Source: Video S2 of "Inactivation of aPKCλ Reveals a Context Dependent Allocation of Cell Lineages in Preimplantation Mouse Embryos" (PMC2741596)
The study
The authors reduce aPKCλ with siRNA injected at the 2-cell stage, or inject mRNA for a kinase-dead form, and test what this does to cell polarity, cell division and the placing of cells inside or outside the embryo.

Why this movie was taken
It is the control for a matching aPKCλ siRNA movie. Both blastomeres of a 2-cell mouse embryo (OF1 strain) were injected with a negative-control siRNA plus mRNAs for tubulin-GFP (green, microtubules and mitotic spindles) and ezrin-mCherry (red, ezrin, used as a marker of cell polarity). The embryo was filmed live in culture on a spinning-disk confocal, during the 8- to 16-cell stage transition. There is a single panel, with parts of neighbouring embryos at the edges. The caption gives one acquisition every 30 min; no clock or scale bar is visible in the frames supplied, and whether each of the 70 frames is a separate time point is not stated. Whether it shows one optical section or a projection is also not stated.

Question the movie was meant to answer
In a control embryo, where is ezrin in each cell before, during and after division, and does its distribution change?

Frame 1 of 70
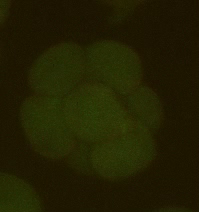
This is a mouse embryo at about the 8-cell stage, when blastomeres that were alike all around begin to build an apical domain on the outward face and adhesive contacts on the inner faces. Known from other work, E-cadherin flattens the cells together at compaction, while ezrin, which links membrane to cortical actin, concentrates with microvilli at the contact-free surface; aPKC belongs to the same apical system. The next division can then share the apical cortex between both daughters or give it mostly to an outer one, biasing trophectoderm versus inner cell mass. This control embryo, with normal aPKCλ, shows where ezrin sits through that division.

Here the embryo has not fully compacted: about seven blastomeres are visible (an eighth may be hidden), still rounded, with deep clefts between them. Tubulin-GFP is diffuse through each cytoplasm and no spindle is seen, so the visible cells are probably in interphase. A small tubulin-rich spot near the contact between the central cell and a neighbour could be a midbody left from the last cleavage. Ezrin-mCherry is barely above background, with only a hint along some cell edges, perhaps because little has been translated yet; apical enrichment can't be judged yet.

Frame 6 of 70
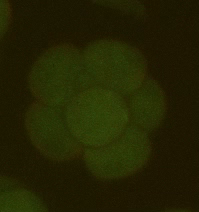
The blastomeres stay in interphase: tubulin-GFP remains diffuse, with no spindle or furrow in any visible cell. Its signal steps up by about a fifth between frames 5 and 6, but neighbouring embryos brighten by a similar amount in the same frame, so this is probably a change in imaging rather than a burst of translation. Ezrin-mCherry is slightly easier to see as a thin rim on the outward-facing membranes of the peripheral cells, especially the two on the left, and weaker where cells meet. That would fit early recruitment to contact-free cortex, but the signal is too faint to call a polarised cap.

The central blastomere gradually changes from an angular to a nearly circular outline, while the partly hidden cell below it drops out of view. Cells shifting or the embryo rolling relative to the focal plane probably explains both; rounding before mitosis is possible but has no spindle to support it. Deep clefts persist, so compaction has not advanced. The possible midbody spot becomes very faint; a small tubulin-rich point later at the same edge of the central cell could be the same structure or its remnant.

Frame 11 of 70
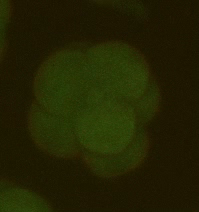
The blastomeres are drawing together, probably the start of compaction. The outline shrinks slightly, the cleft between the two upper cells becomes shallower, and by frame 11 their borders with the central cell have blurred, most of this happening after frame 9. E-cadherin adhesion together with cortical actomyosin tension drives such flattening in other mouse embryos; neither is labelled here. Rolling must contribute too, because the central cell shifts over its lower neighbour and the right-hand cell becomes more covered, so some of the lost clefts may be overlap. The central cell's lower margin stays sharply rounded, so compaction is incomplete.

Ezrin-mCherry now forms a faint rim on the outward faces of most peripheral cells, including the lower and right-hand ones, and is not visibly enriched at contacts. That strengthens the case for contact-free cortical recruitment, though the signal remains weak. Tubulin-GFP stays diffuse without spindles, so the central cell's earlier rounding has not led to visible mitosis.

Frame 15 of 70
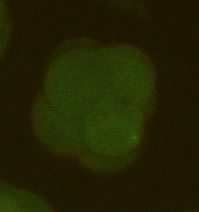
The central blastomere carries a local concentration of microtubules near its outward edge that is strengthening or rotating into view: tubulin-GFP goes from a faint patch at frame 13 to a compact focus at frame 15. It sits where a much fainter point had lain along this cell's edge since the first hours. Mouse embryos at this stage lack centrioles, and in other work microtubules grow from scattered pericentriolar material, some of it apical, or from the bridge left by the previous division. The continuity of position favours that persistent bridge; a new aster or a spindle pole seen end-on is less likely, with no bipolar spindle or furrow visible.

The blastomeres keep drawing together: the central cell's borders with its upper and left neighbours blur further, although its lower margin stays distinct. Rolling still contributes, as the right-hand cell slips almost out of view while a cell behind the upper-left one becomes clearer, possibly the missing eighth. Ezrin-mCherry remains a faint rim on outward faces but is creeping up: the rim is now slightly brighter than the cell interiors, where at the start it was dimmer. There is no visible enrichment at contacts.

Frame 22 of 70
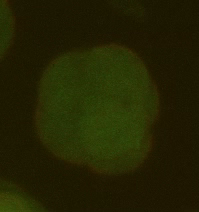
The embryo is now clearly compacting: its blastomeres spread their contacts over one another and the whole cluster rounds into a smoother mass. The notch between the two left-hand cells flattens over frames 19 to 22 and the upper cleft becomes a shallow dip. The central cell's once sharp lower margin largely dissolves into its neighbours, although indentations persist beside the lower cell. Some rolling continues, but flattening around much of the outline is hard to explain by overlap alone.

The microtubule focus brightens to frame 17, then dwindles to a faint point and is lost by frame 22, without a spindle or furrow. As it fades it lies close to the border between the central cell and the lower one, which favours a remnant intercellular bridge over a spindle pole; depolymerisation or loss of focus could explain the fading. Mitotic entry now looks less likely.

Ezrin-mCherry follows the contact-free surface as a thin, more continuous rim, with no visible enrichment at contacts, consistent with apical polarity but still weak.

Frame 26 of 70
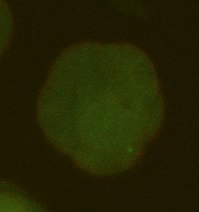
The compacting embryo largely holds its shape and turns as a unit. The clefts flanking the lower cell and the dip between the two upper cells all shift the same way around the outline, so cell-cell adhesion seems strong enough to carry the blastomeres together. The clefts persist, leaving compaction incomplete.

The microtubule focus returns at frame 23 beside the border between the central and lower cells, and stays compact through frame 26, moving with the turning embryo. Its return makes loss of focus a better explanation for its disappearance by frame 22 than depolymerisation, if it is the same structure. A point this stable, near a cell border and without a partner pole, probably marks a persistent intercellular bridge; a non-centrosomal microtubule cluster remains possible. No spindle or furrow is visible, so the cells still appear to be in interphase.

Ezrin-mCherry stays a weak rim on contact-free membrane, but not an even one. A patch on the lower cell's outer face, next to its cleft with the left-hand cell, stays about 1.3 to 1.6 times brighter than the typical rim in every frame from 23 to 26, with little or no matching tubulin excess. That fits local apical enrichment in this cell, though its brightness varies and it is not clearly growing.

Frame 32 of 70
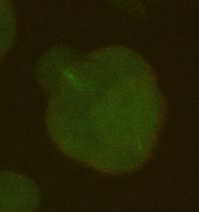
The upper-left blastomere has gone through mitosis, the first 8- to 16-cell division seen here. No spindle is visible at frame 29. By frame 30 the cell has rounded outward and its tubulin-GFP is gathered into a barrel-shaped spindle, probably at metaphase. The spindle lengthens at frame 31, consistent with anaphase, and by frame 32 it is a narrow bundle across a deep constriction, as expected of a central spindle bundled during cytokinesis.

The spindle axis runs from the free surface toward the embryo's interior, so one daughter bulges outside and the other lies deeper. This orientation could give most of the apical cortex to the outer daughter, but the inner one's final position is not yet settled. Ezrin-mCherry on the dividing cell's outer face nevertheless drops to about half its interphase level by frame 32, while the rest of the embryo's rim holds steady. Tubulin there falls too, by about a third, so rounding away from the focal plane explains much of it; real dilution or partial release of ezrin is possible.

The other visible cells show no spindle, so division is asynchronous. The lower focus persists separately, dimming at frame 32, which still fits an old intercellular bridge.

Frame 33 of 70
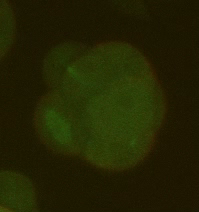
A second blastomere, the left-hand neighbour of the dividing cell, has entered mitosis. It had only diffuse tubulin-GFP at frame 32, and now a broad, barrel-shaped spindle stands out against dimmer cytoplasm, as expected when interphase microtubules disassemble and tubulin is drawn into the spindle. It is probably at or near metaphase. The cell has rounded and bulged outward, deepening its clefts with both neighbours. Mitotic cortical tension probably opposes the flattening gained in compaction.

This spindle lies nearly parallel to the free surface, about 85° from the embryo's radius, unlike the first one. If it holds that angle, both daughters should inherit outer cortex, though any tilt out of the imaging plane is unknown. An ezrin-mCherry rim remains on the mitotic cell's outer face but is about a quarter dimmer than before. Tubulin at the same edge drops by only about a tenth, so rounding may not explain all of the fall; ezrin is reduced there, not abolished.

In the first division, the central-spindle bundle thins and dims, consistent with late cytokinesis. The outer daughter sits slightly closer to the embryo but still protrudes.

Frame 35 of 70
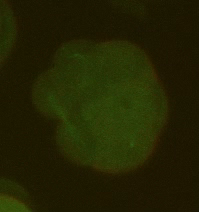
The left-hand blastomere divides, and its spindle angle holds: both daughters keep an outward face. Tubulin-GFP splits into two masses along the former spindle axis by frame 34, as in anaphase to telophase, while a cleft opens from the free surface. By frame 35 the cleft is deep and a narrow microtubule bundle crosses it, linking the daughters in late cytokinesis. This looks like a symmetric division with respect to the apical cortex, in contrast to the first, although later movement could still place a daughter inside.

Ezrin-mCherry remains a trace on the daughters' outer faces, so cortex is shared but equal ezrin inheritance can't be shown.

In the first division, the remaining bridge thins and swings from pointing inward to lying nearly along the surface, as the outer daughter flattens against its neighbours. Renewed adhesion probably pulls it in; some rolling may contribute. This makes the inner sister's final position less certain. The older focus persists elsewhere, unaffected.

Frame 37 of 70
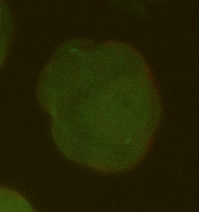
The newly divided left-hand cells are leaving mitosis and being drawn back into the compacting embryo. The cleft separating the upper daughter from the neighbouring first-division daughter is nearly gone by frame 36, and the cleft between the two sisters becomes shallower through frame 37. Mitotic cortical tension probably relaxes while cadherin contacts spread again, so the rounding was a temporary reversal of compaction. Both sisters keep a broad outward face, supporting the symmetric outcome.

Their tubulin-GFP masses disperse as the central-spindle bundle shrinks to a faint bridge at the base of the cleft, close to the free surface; microtubules are probably reorganising for interphase, but abscission isn't shown. In the first division, the bridge condenses by frame 36 into a bright, compact focus with a short tail, probably a maturing midbody.

Ezrin-mCherry stays on contact-free surfaces, clearest on undivided cells at the right and only faint on the new daughters, with no visible build-up at their new contact. The older focus persists.

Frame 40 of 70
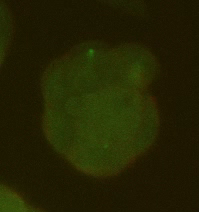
A third blastomere, the upper-right one, has entered mitosis. It showed only diffuse tubulin-GFP at frame 37; a compact spindle stands out at frame 38, then broadens and lengthens at frame 39 and dims by frame 40, consistent with anaphase onset followed by spindle disassembly, though loss of focus could also dim it. The cell bulges as it rounds, and its cleft with the right-hand neighbour deepens sharply. That notch probably marks the old cell border rather than a cleavage furrow, because separated daughters aren't resolved. The spindle lies obliquely to the surface, so apical inheritance is unclear.

The left-hand sisters meanwhile nearly erase their cleft, and their bridge is hard to see by frame 40, as readhesion continues. The first-division midbody persists, flickering before it brightens at frame 40, while the embryo turns as a unit.

Ezrin-mCherry marks the right-hand cell's exposed shoulder but dims by about a quarter on the mitotic cell's outer face, tubulin there falling slightly less. At frame 40 a patch of ezrin appears beside the fading spindle, deep to the notch, well above the surrounding level. Brighter metaphase spindles show no such patch, so it isn't spillover from tubulin. Ezrin recruited to an ingressing furrow would fit; overlapping or folded membrane is equally possible.

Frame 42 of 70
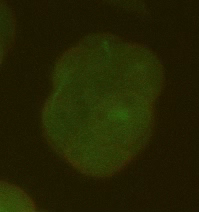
A fourth blastomere, apparently the central one, has entered mitosis. It shows only diffuse tubulin-GFP at frame 41, and by frame 42 a compact barrel spindle, probably at metaphase. The spindle's long axis lies roughly in the imaging plane, but which part of this cell is free surface is unclear, so apical inheritance can't be predicted. The old focus at its lower border fades at frame 41 and is gone at 42. In other work, interphase bridges are dismantled around mitosis, which would fit, though loss of focus would too.

The upper-right cell's spindle signal shrinks to a trace as its notch becomes shallower, consistent with mitotic exit and readhesion; separate daughters remain unresolved. Between the left-hand sisters, a thin microtubule bundle now spans a reopened shallow cleft, so their bridge had probably left focus rather than been lost. The first-division midbody dims and lengthens, possibly seen more side-on as the embryo turns.

Ezrin-mCherry stays a weak rim on outward faces; the right-hand shoulder patch fades, possibly through rolling. The ezrin patch inside the upper-right cell persists at frame 41 and has dispersed or left focus by frame 42, lasting about as long as the division it accompanied.

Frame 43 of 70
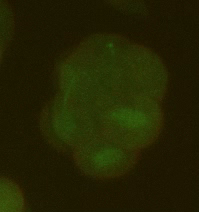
Two blastomeres are now clearly in mitosis together. The lower cell, with only diffuse tubulin-GFP at frame 42, has a broad spindle, probably near metaphase, and has rounded out between deep new clefts, again locally reversing compaction. Its spindle lies roughly parallel to the outer surface, which would favour sharing apical cortex if that angle holds.

The fourth cell's spindle has become longer and broader, through maturation, early anaphase or better focus; no separated poles or furrow are seen. As this cell bulges, it shows a clear outward face on the right, so calling it the central blastomere may have been wrong, unless rolling has carried that cell to the edge. Its spindle points from the interior toward that face, favouring unequal apical inheritance.

The left-hand sisters' microtubule bundle now lies deeper, fitting readhesion over their bridge, or rolling. A diffuse tubulin-rich patch in the lower sister's region is ambiguous: an overlapping mitotic cell or interphase microtubules. A dim crescent of another cell emerging behind it makes the first possible. The first-division midbody is compact again. Ezrin-mCherry on the lower cell's outer face falls by about a fifth as it rounds, with tubulin there falling as much, while the fourth cell's outer rim does not dim. Ezrin therefore stays on both faces.

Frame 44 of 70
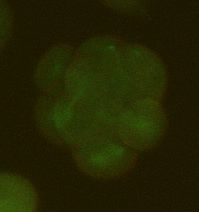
The lower blastomere has entered anaphase. Its single spindle has split into two tubulin-rich masses, still within one undivided cell. The axis tilts slightly but remains closer to parallel than perpendicular to the outer surface. The faint ezrin-mCherry rim spans the outer cortex beside both masses, so both daughters are likely to inherit some.

The fourth blastomere seems to be leaving metaphase too. Its compact spindle has broadened into a diffuse outer mass, with a weaker patch toward the interior, fitting late anaphase or telophase along the inside-outside axis. An inner daughter isn't resolved.

On the left, two dim, rounded cells now stand out with a deep cleft between them, each with its own tubulin-rich patch. This would fit a sixth blastomere, mostly below the focal plane, reaching telophase, with the ambiguous patch of frame 43 as its out-of-focus spindle. No spindle or bridge is resolved between them, so rolling could also have exposed two cells already there. The left-hand sisters' bundle still tracks smoothly inward from their old cleft as the embryo turns, so it is most simply still their bridge, although its ends now lie in tubulin-rich regions and a separate telophase bridge remains possible.

Ezrin-mCherry remains too faint to show unequal partitioning. The first-division midbody persists.

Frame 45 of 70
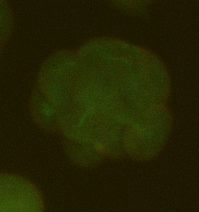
The lower blastomere has gone from anaphase to cytokinesis. Its two tubulin-rich masses have dispersed, and a notch in the outer surface now separates a rounded left daughter from a shallower right-hand one. Both reach the outside, supporting a broadly symmetric division, although the right daughter is partly merged with its neighbours.

At the base of that notch is a compact spot with both tubulin-GFP and ezrin-mCherry, possibly the ingressed furrow around a central-spindle bundle, as in the upper-right cell's division. In other cells ezrin is activated at the cleavage furrow (PMC6933522), so it may be recruited there. Apposed or folded membranes would also look brighter, and this cell's outer face already carried an ezrin patch before it divided.

The fourth blastomere's spindle signal has largely dispersed, fitting mitotic exit; a faint patch inside the embryo and a streak in the outer lobe suggest an inner and an outer daughter, without a resolved border. The interior bundle is sharper as it moves inward with the turning embryo. The first-division midbody's bright focus becomes a thin streak just inside the surface, probably the same bridge seen side-on. On the left, the lower of the two dim cells keeps a compact tubulin mass, consistent with recent exit from mitosis. The ezrin rim elsewhere stays weak.

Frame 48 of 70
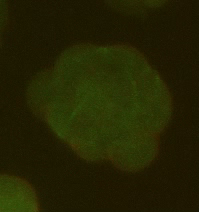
The dividing blastomeres are settling back into the compacting embryo, with no new spindle visible. The lower division's left daughter, protruding at frame 45, is hardly visible from frame 46. Such an abrupt loss suggests that it tucked behind its neighbours as the embryo turned, perhaps helped by readhesion, so its final position is unclear. The upper-left cleft flattens more gradually. The left-hand cell still bulges, but its tubulin-rich patch spreads and fades by frame 47, fitting mitotic exit or loss of focus.

Sister cells probably remain connected. The interior microtubule bundle persists, and the thin bundle on the right, carried inward along the path of the first-division midbody, is probably that division's bridge. A bright tubulin focus appears at the upper-left cleft at frame 46 and dims by frame 48. The embryo's turn carries structures at the top to the right, away from that cleft, so this is more likely another pair's bridge coming into view than the first-division midbody. A further focus appears at the right-hand surface.

An ezrin-mCherry patch stays near the lower division site after the notch closes, moving with the turning surface and now apart from the nearby microtubule focus. That weakens a furrow-specific reading; retained surface ezrin or folded membrane is equally plausible.

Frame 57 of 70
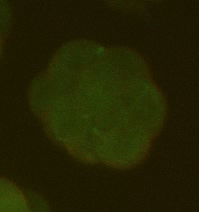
The embryo is in post-mitotic interphase and resuming compaction: no spindle or furrow is seen, and the daughters spread back against their neighbours. The deep notch between the right-hand and lower-right cells opens into a shallow dip, mostly by frame 51, and the left-hand cell protrudes less by frame 57. Rolling may contribute, and scalloped borders show that compaction remains incomplete.

Sister cells probably stay linked by ageing cytokinetic bridges. The interior microtubule bundle swings toward the horizontal, thins and shortens, leaving a faint spot by frame 57; compaction of a bridge or tilt could produce this. Foci in the upper cleft and at the right-hand cleft both persist, favouring stable midbody remnants. A curved line that appears at the inner border of the lower-right cell around frame 50 comes and goes, so its dimming can't be read as abscission.

Ezrin-mCherry remains on contact-free surfaces but unevenly. The lower cells' outer faces, including a lasting patch at the lower-left indentation about twice the typical rim, are now nearly twice as bright as the upper and left ones; before the divisions the two sides differed by less than a fifth. Tubulin differs less, so focus alone may not account for it. Unequal inheritance would fit, but rolling has shuffled which cells are compared, and inner cells are too poorly resolved to say whether they lack ezrin.

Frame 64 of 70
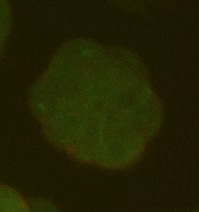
The embryo stays in interphase, with its daughter cells reorganising their microtubules; no cell shows a spindle or furrow. Compaction doesn't visibly advance: the scalloped outline persists, and the notch between the right-hand and lower-right cells sharpens slightly again.

Thin tubulin-GFP lines persist faintly in the interior, and the one at the inner border of the lower-right cell straightens and lengthens by frame 64. In other work, microtubules collect beneath cell contacts at this stage, which would fit; a cytokinetic bridge turning side-on is the alternative. The upper-cleft focus moves inward, stretches after frame 59 and dims by frame 64, as expected if readhesion or rolling turns a surviving bridge. The right-hand cleft keeps its focus, about as bright as before. A new point appears in the left-hand cell at frame 61 and persists, either another bridge coming into focus or a new microtubule cluster.

Ezrin-mCherry still rims outward faces, clearest on the lower cells and in a patch at the lower-left indentation about twice the typical rim, and weakest on the upper and left cells. There is no visible enrichment at contacts. The unevenness is stable over these frames, so it is a lasting difference between exposed faces rather than flicker.

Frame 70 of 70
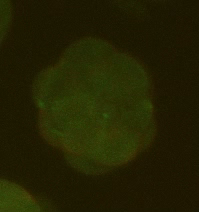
The embryo ends in interphase, still turning as a unit and only partly compacted. From about frame 67 a cell emerges beneath the lower cells, and by frame 70 it bulges clearly. Rolling probably exposes it, since no spindle or furrow precedes it; it could be the lower-division daughter lost from view at frame 46.

A tubulin focus appears at frame 68 at the inner end of the line along the lower-right cell's border, dims, then returns by frame 70. A focus with a tail favours an intercellular bridge over microtubules simply lining a contact. Foci also persist at the left and right clefts, so several sister pairs may remain linked.

Ezrin-mCherry still rims the lower cells' outer faces, now partly overlapping the emerging cell, so this isn't evidence of ezrin at a contact. The emerging cell's own rim is very weak, through low ezrin or poor focus. The upper and left faces also remain weak, at about three-fifths of the lower faces. Across the movie, outward-facing ezrin dims as cells divide but is never lost from the surface as a whole, and it ends unevenly shared among exposed faces; its loss from inner daughters isn't resolved.

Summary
In a mouse embryo at about the 8-cell stage, blastomeres adhere through their inner contacts while building an apical cortex on the exposed face; the division axis then helps set how that cortex is shared. Times assume one 30-min acquisition per frame, which is not confirmed.

Blastomeres began rounded, with diffuse interphase tubulin, and partly compacted by frame 22 (about 10.5 h), while ezrin became a faint rim on contact-free membrane. Five blastomeres then formed visible spindles asynchronously, at frames 30, 33, 38, 42 and 43 (about 14.5–21 h); two dim rounded cells at frame 44 suggest a sixth division outside the focal plane. A spread of about six hours is usual (PMC2781390). Each dividing cell rounded or bulged outward, locally reversing compaction. In the imaging plane, the first and fourth spindles pointed inward, the second and fifth lay closer to the surface plane and the third was oblique, so orientation was mixed. Daughters partly readhered, and some stayed linked by probable microtubule bridges. No spindle was seen after frame 44 (21.5 h), and the embryo stayed scalloped to frame 70 (34.5 h). Rolling hid some cells, so a full 16-cell count can't be confirmed.

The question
The movie answers it partly. Before division, ezrin lies on contact-free membrane, with no clear enrichment at contacts; the rim goes from dimmer than the cell interiors (about 0.9 times) to brighter (about 1.2 times) by frame 28. During division, the outer-face rim dims to about two-thirds to three-quarters of its interphase level in four dividing cells, but does not vanish. Tubulin at the same edge falls too, less in three of the four, so rounding out of focus explains much of this and real ezrin loss is unproven. Afterwards outward faces still carry ezrin, but unevenly: lower faces end about 1.6 to 2 times as bright as upper and left ones, against less than 1.2 before division. So the surface location persists, while its evenness changes. When both daughters stay outside, both probably inherit some. Weak signal, rolling and poorly resolved inner cells leave unequal partitioning, or loss from inner daughters, unanswered.

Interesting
Probable intercellular bridges long outlast division: one focus at the central cell's edge is clear from frame 13 to 41 apart from a gap at frame 22, perhaps traceable from the start, and others remain at frame 70. They could organise microtubules in cells lacking centrioles. I'm moderately sure they are bridges, less sure of their identity over time. Midbody markers with membrane labelling, then laser cutting, would test identity and function.

Compaction recovers incompletely after division: the outline is slightly smoother at frame 26 than at frame 70. Mitotic tension may relax without full restoration of adhesion, or imaging may have stressed the embryo. The difference is small but consistent, its cause isn't clear. Compare E-cadherin, myosin and contact angles in 3D with unfilmed embryos.

Ezrin brightens next to late-division microtubules twice: in the upper-right cell at frames 40–41, and at the lower cleavage notch at frame 45, where a surface patch then lasts to frame 70. Ezrin may be recruited to the furrow, or the lower patch may be retained apical ezrin, since that cell's outer face already had one from frame 23. Confidence is low, since folded or overlapping membrane would look similar. Faster 3D imaging with a neutral membrane marker and phospho-ERM staining would separate these.

